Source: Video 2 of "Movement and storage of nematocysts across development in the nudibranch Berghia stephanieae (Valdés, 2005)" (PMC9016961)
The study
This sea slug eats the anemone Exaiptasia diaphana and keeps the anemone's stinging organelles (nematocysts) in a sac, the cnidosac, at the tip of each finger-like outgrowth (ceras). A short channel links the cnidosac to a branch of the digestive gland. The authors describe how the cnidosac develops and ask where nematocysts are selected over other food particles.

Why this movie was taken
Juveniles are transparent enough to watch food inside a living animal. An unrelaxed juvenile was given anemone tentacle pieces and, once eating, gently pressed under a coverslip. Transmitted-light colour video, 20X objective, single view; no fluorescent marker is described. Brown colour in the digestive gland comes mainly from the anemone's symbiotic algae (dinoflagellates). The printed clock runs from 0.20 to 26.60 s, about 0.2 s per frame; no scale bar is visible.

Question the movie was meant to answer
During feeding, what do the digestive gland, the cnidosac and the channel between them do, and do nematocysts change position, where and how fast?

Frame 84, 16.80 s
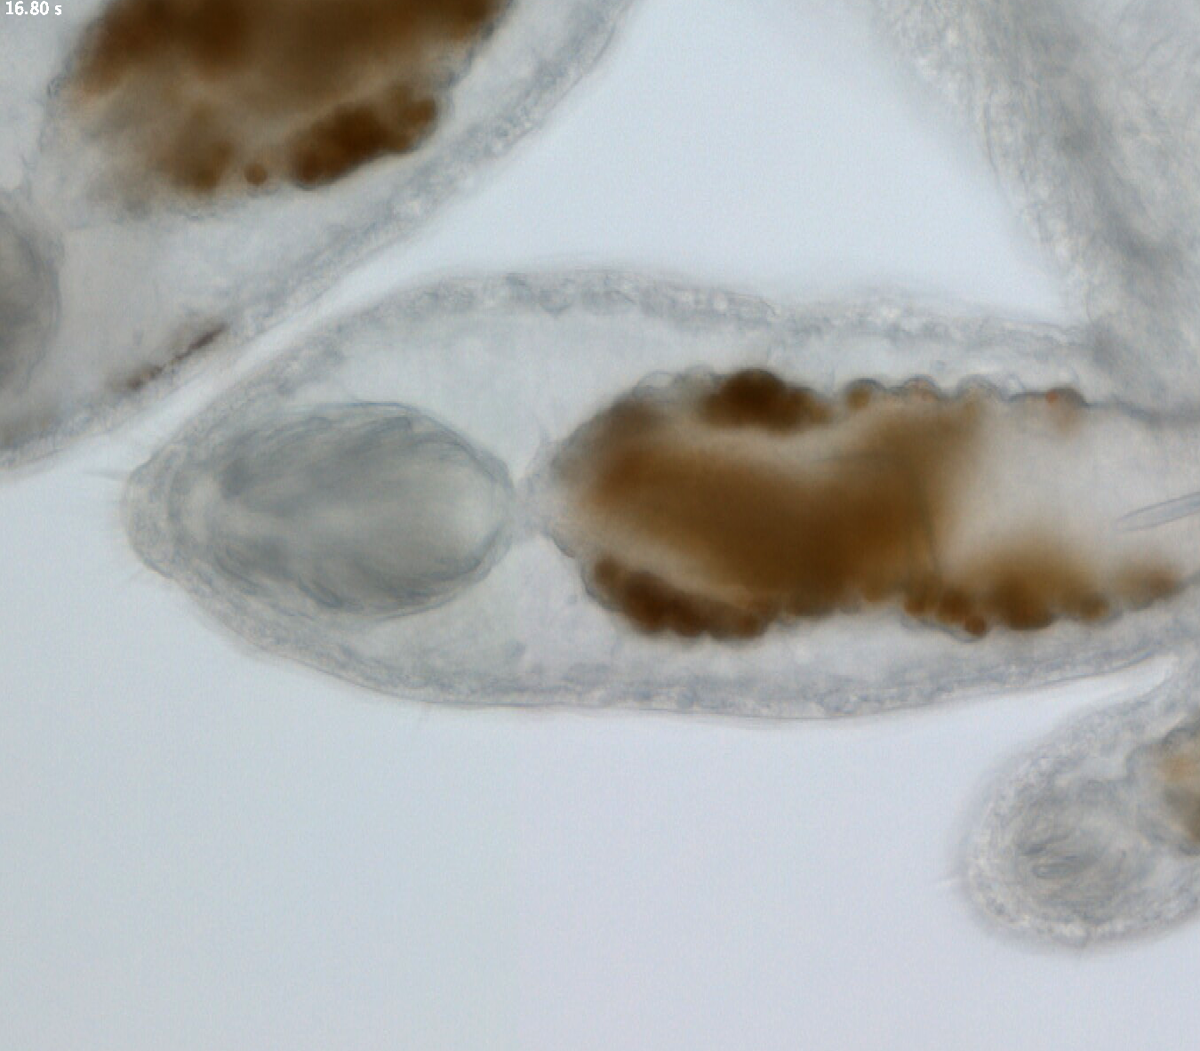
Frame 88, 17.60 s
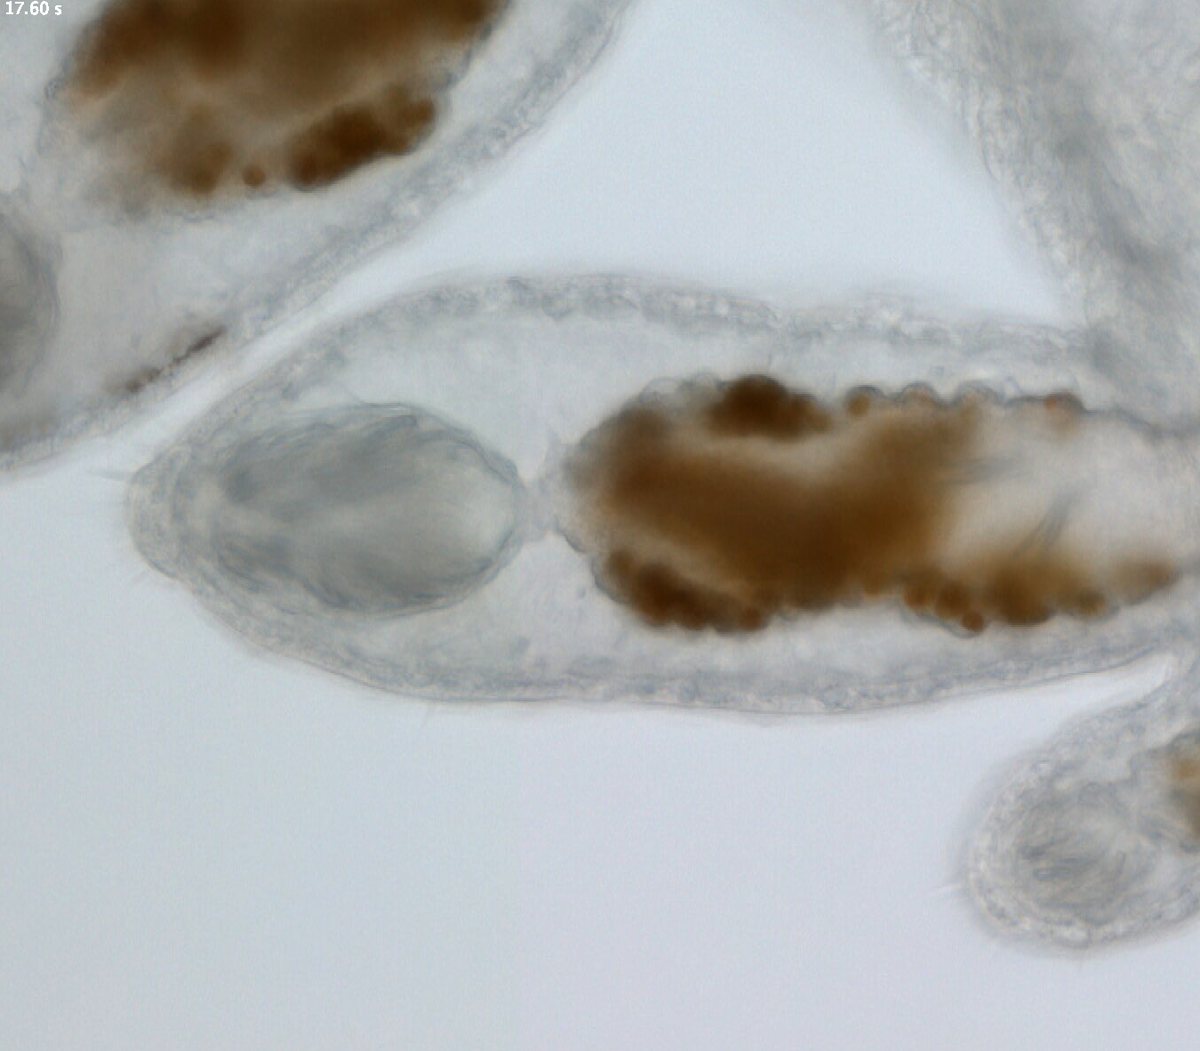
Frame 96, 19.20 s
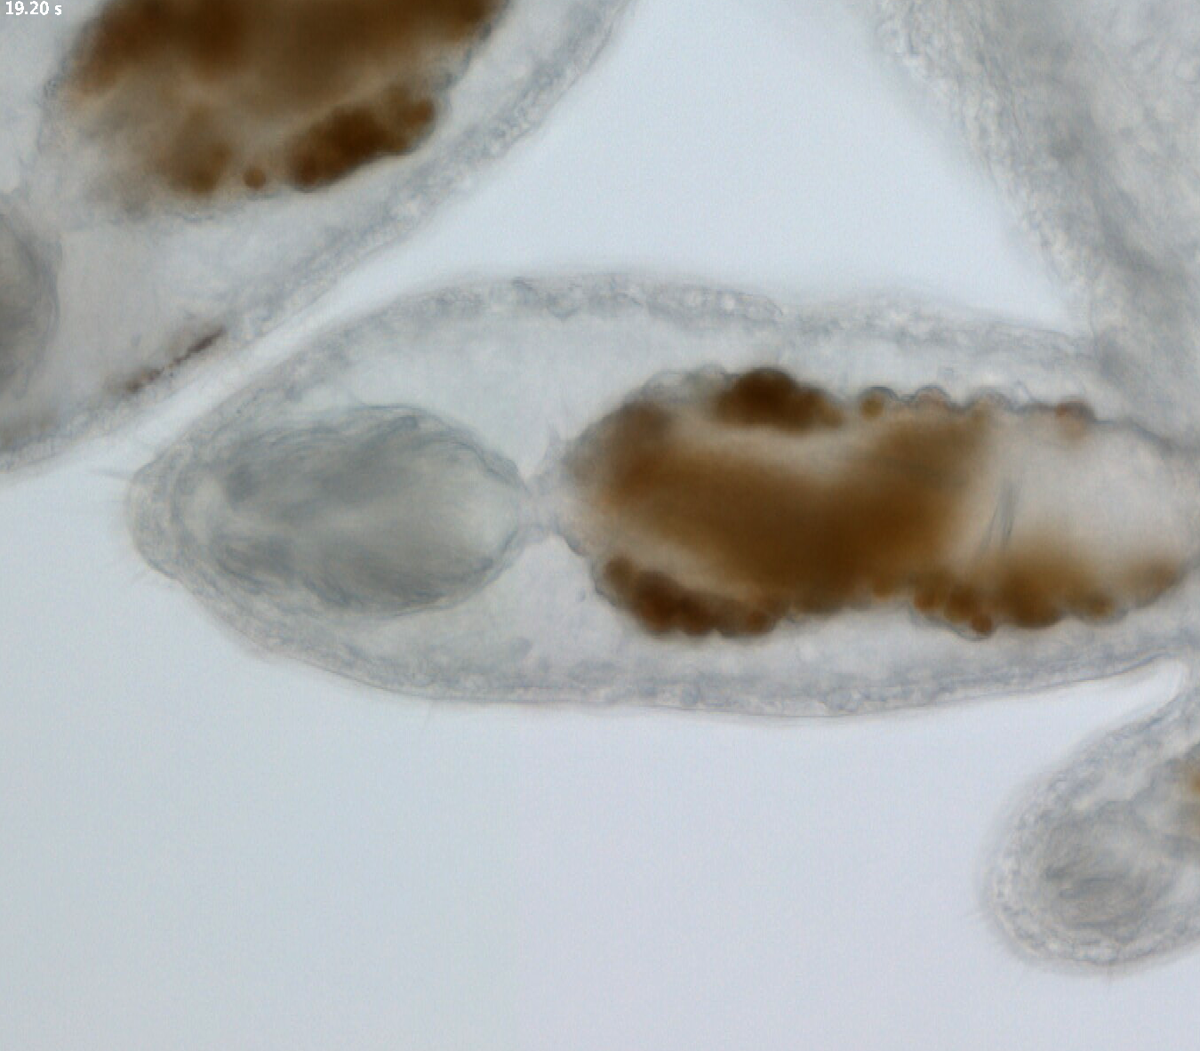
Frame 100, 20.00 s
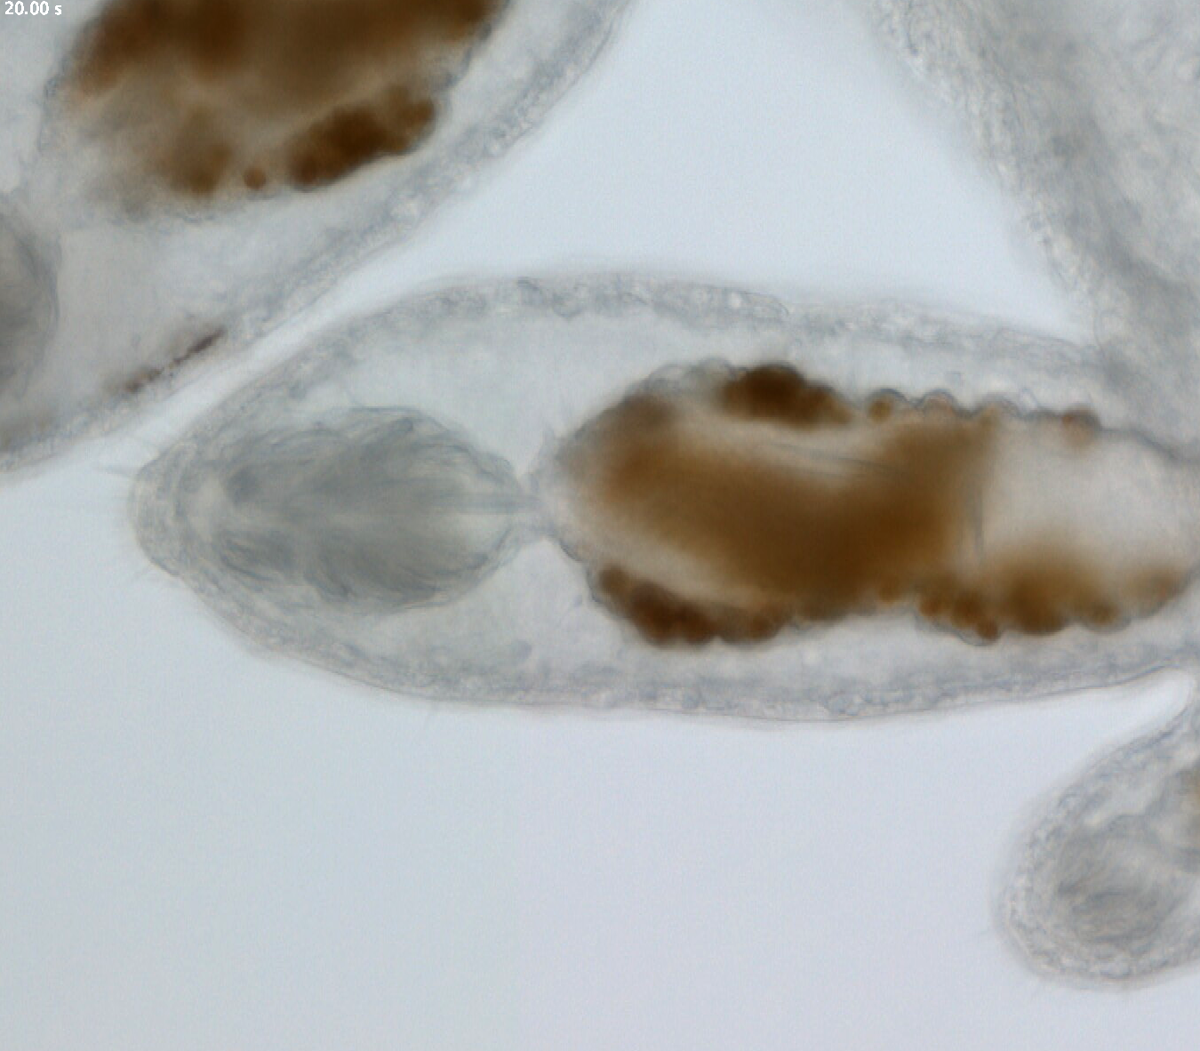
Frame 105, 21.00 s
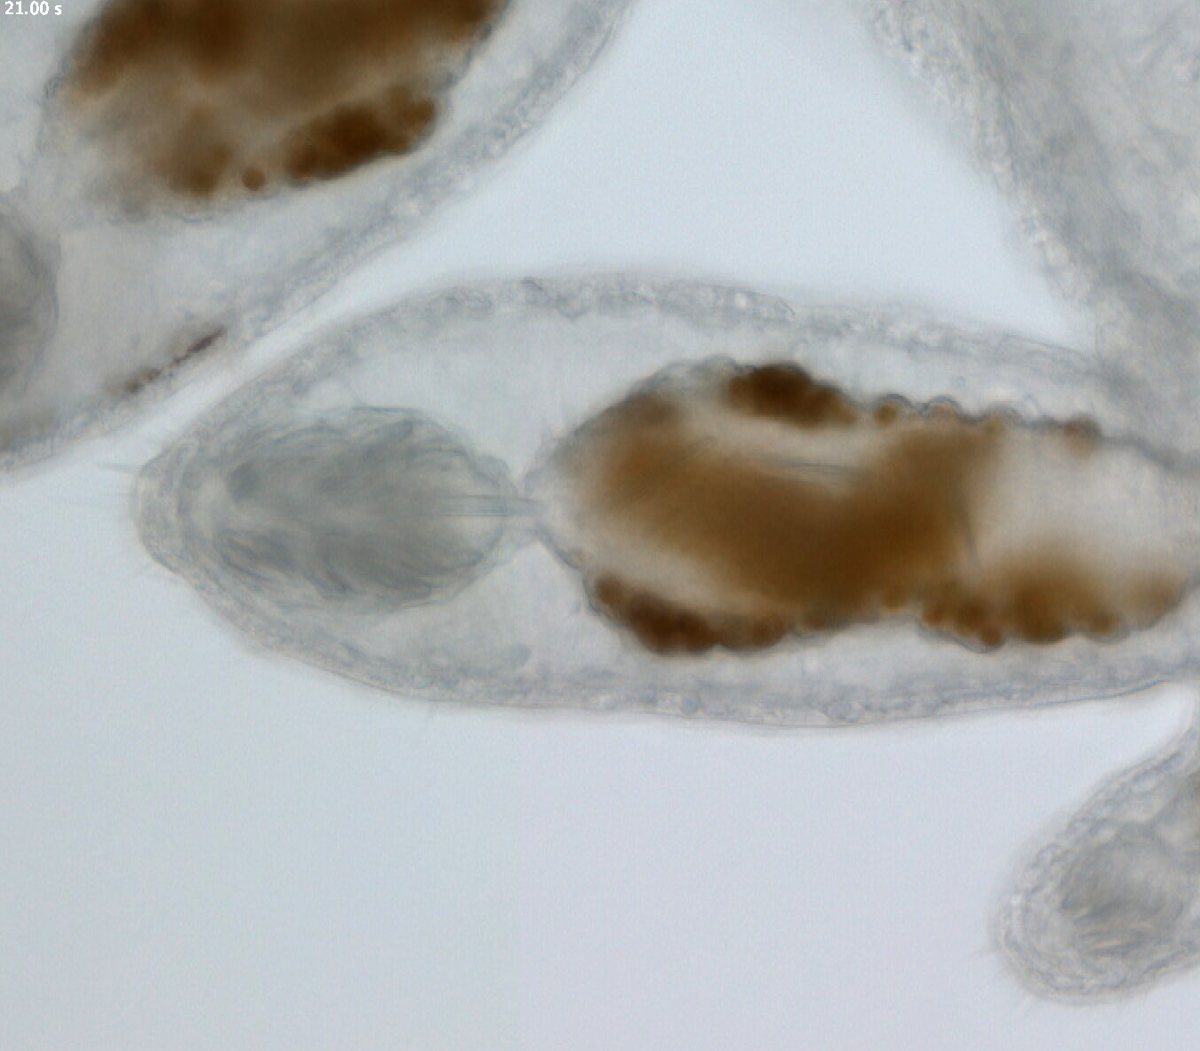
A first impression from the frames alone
Nematocysts leave the cnidosac and re-enter the gland as the gland refills. Seen: slender capsules first appear on the cnidosac side (about frame 99), lie straight through the neck by frame 100, and one ends up beside the algal material in the gland by frame 102, while a second slides into the neck by frame 105. The cnidosac shrinks as the gland walls move apart. Established view: nematocysts pass to the cnidosac and are engulfed by cnidophages. Inference: entry is reversible until capture, so each gland cycle could flush the cnidosac and remove whatever the cnidophages have not taken. That would place retention, and possibly selection, after entry. The capsules leaving cannot be matched to those that entered near frames 78-80.

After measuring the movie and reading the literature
Stinging capsule flows back out of storage sac
In one feeding baby sea slug, one stolen stinging capsule shoots from its storage sac back into the gut as the gut branch widens, an event the authors already show in their Fig. 6; a second capsule gets only partly out and goes back in.

The sea slug Berghia stores stinging capsules from its anemone prey in a sac, the cnidosac, joined by a narrow neck to a branch of the digestive gland. The first reader reported capsules leaving the sac. For one capsule, in one pressed animal, this is right. It appears inside the sac at frame 99, spans the neck at frame 100, has its rear end on the gland side at frame 101, and then lies over the algal mass. It crosses in one or two frames. It has two edges and a rounded tip, so it is not a fold.

The exit follows fluid exchange. In a strong gland contraction (frames 76-88) the cnidosac brightens by about 14 grey levels and widens by about 18 px, as one capsule is seen entering and a second probably does. The sac then darkens and narrows as the gland refills and the capsule leaves. Which muscle drives this is untested. Dinoflagellates do the same in one other movie; nematocyst exit was not seen in either other movie.

Two counts speak against the wider reading. An earlier contraction, about half as large, filled nothing and moved nothing across, so exchange came with 1 of 2 contractions. And the second capsule, which lodged across the neck by frame 105, went back in, so 1 of 2 mobile capsules stayed. That entry is reversible until a cnidophage captures the capsule is untested: no capture is visible, and all live recordings were pressed.

The finding is already published. Fig. 6D-F marks this exit at 20.00-20.60 s, the text states that contractions move nematocysts out, and the Discussion places selection after entry. The authors call it 'the same nematocyst' that entered, which the movie does not establish.

What is left is small. The second capsule returns at 16.4 +/- 0.4 px/s relative to the neck. I first took the tissue to be still at that time. Tracking both walls shows otherwise: the gland widens by about 10 px and the cnidosac by up to 4 px. Slow refilling of the cnidosac is therefore the simplest cause. Cilia or cnidophage grip remain possible without evidence, and tilt is not excluded. Searches returned entrance anatomy, including a sphincter and ciliated channels, but no live record of such a return.

Verdict: real, but already described and figured by the authors. High-speed, multi-focus imaging of unpressed juveniles would test both the reflux and the return.

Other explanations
Wall folds at the neck: below 3%. The object has two edges and a rounded tip, moves end-on and reappears in the gland.
Capsule at another depth that never crosses: about 4%. Successive frames place it on the sac side, in the neck and on the gland side; but there is one focal plane and 0.2 s sampling.
Cnidosac muscle squeezes the capsule out: about 25% as a contribution. The sac narrows while the gland widens; which drives which is untested.
Reflux produced or exaggerated by the coverslip: not excluded, no unpressed control.
For the second capsule's return: slow refilling of the cnidosac (about 60%), favoured because the sac widens by up to 4 px at the same time; tilt or defocus (about 20%), against which the tip stays sharp in frames 119-129; cilia or cnidophage grip (about 10%), with no direct evidence; the rest unknown.

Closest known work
PMC9016961 (source; opened): same event, same frames, same conclusion on where selection occurs. Left as new: one partial exit with return, and one contraction without exchange, both n = 1.
PMC6234619 (opened at passages): comparative anatomy; entrance simple, ciliated or possibly temporary, B. stephanieae included; no live flow in the passages returned.
PMC9670572 (opened at passages): Fionidae; muscular sphincter at the entrance, intact nematocysts in the gland; fixed tissue in the passages returned.
PMC12205514 (opened at passages): phagocytic genes; nothing on reverse movement in the passages returned.
PMC12590869 (not opened; abstract opening only): nematocyst incorporation in Caloria militaris.

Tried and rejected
Wall folds or a capsule that never crosses: not supported by local-contrast frames and the kymograph. Spliced frames: none. Lamp drift: background flat. Matching leaving to entering capsules: not possible. My earlier claim that tissue is still during the second capsule's return: withdrawn after tracking both walls of gland and cnidosac. My earlier 'at least two enter': narrowed to one seen in the neck and a second likely. Tip tracking before frame 114 is out of focus and was not fitted; body template tracking locked onto the sac's fixed texture. Brown-pixel counts in Additional file 4 after frame 17 were not used, because the animal moves relative to the box.

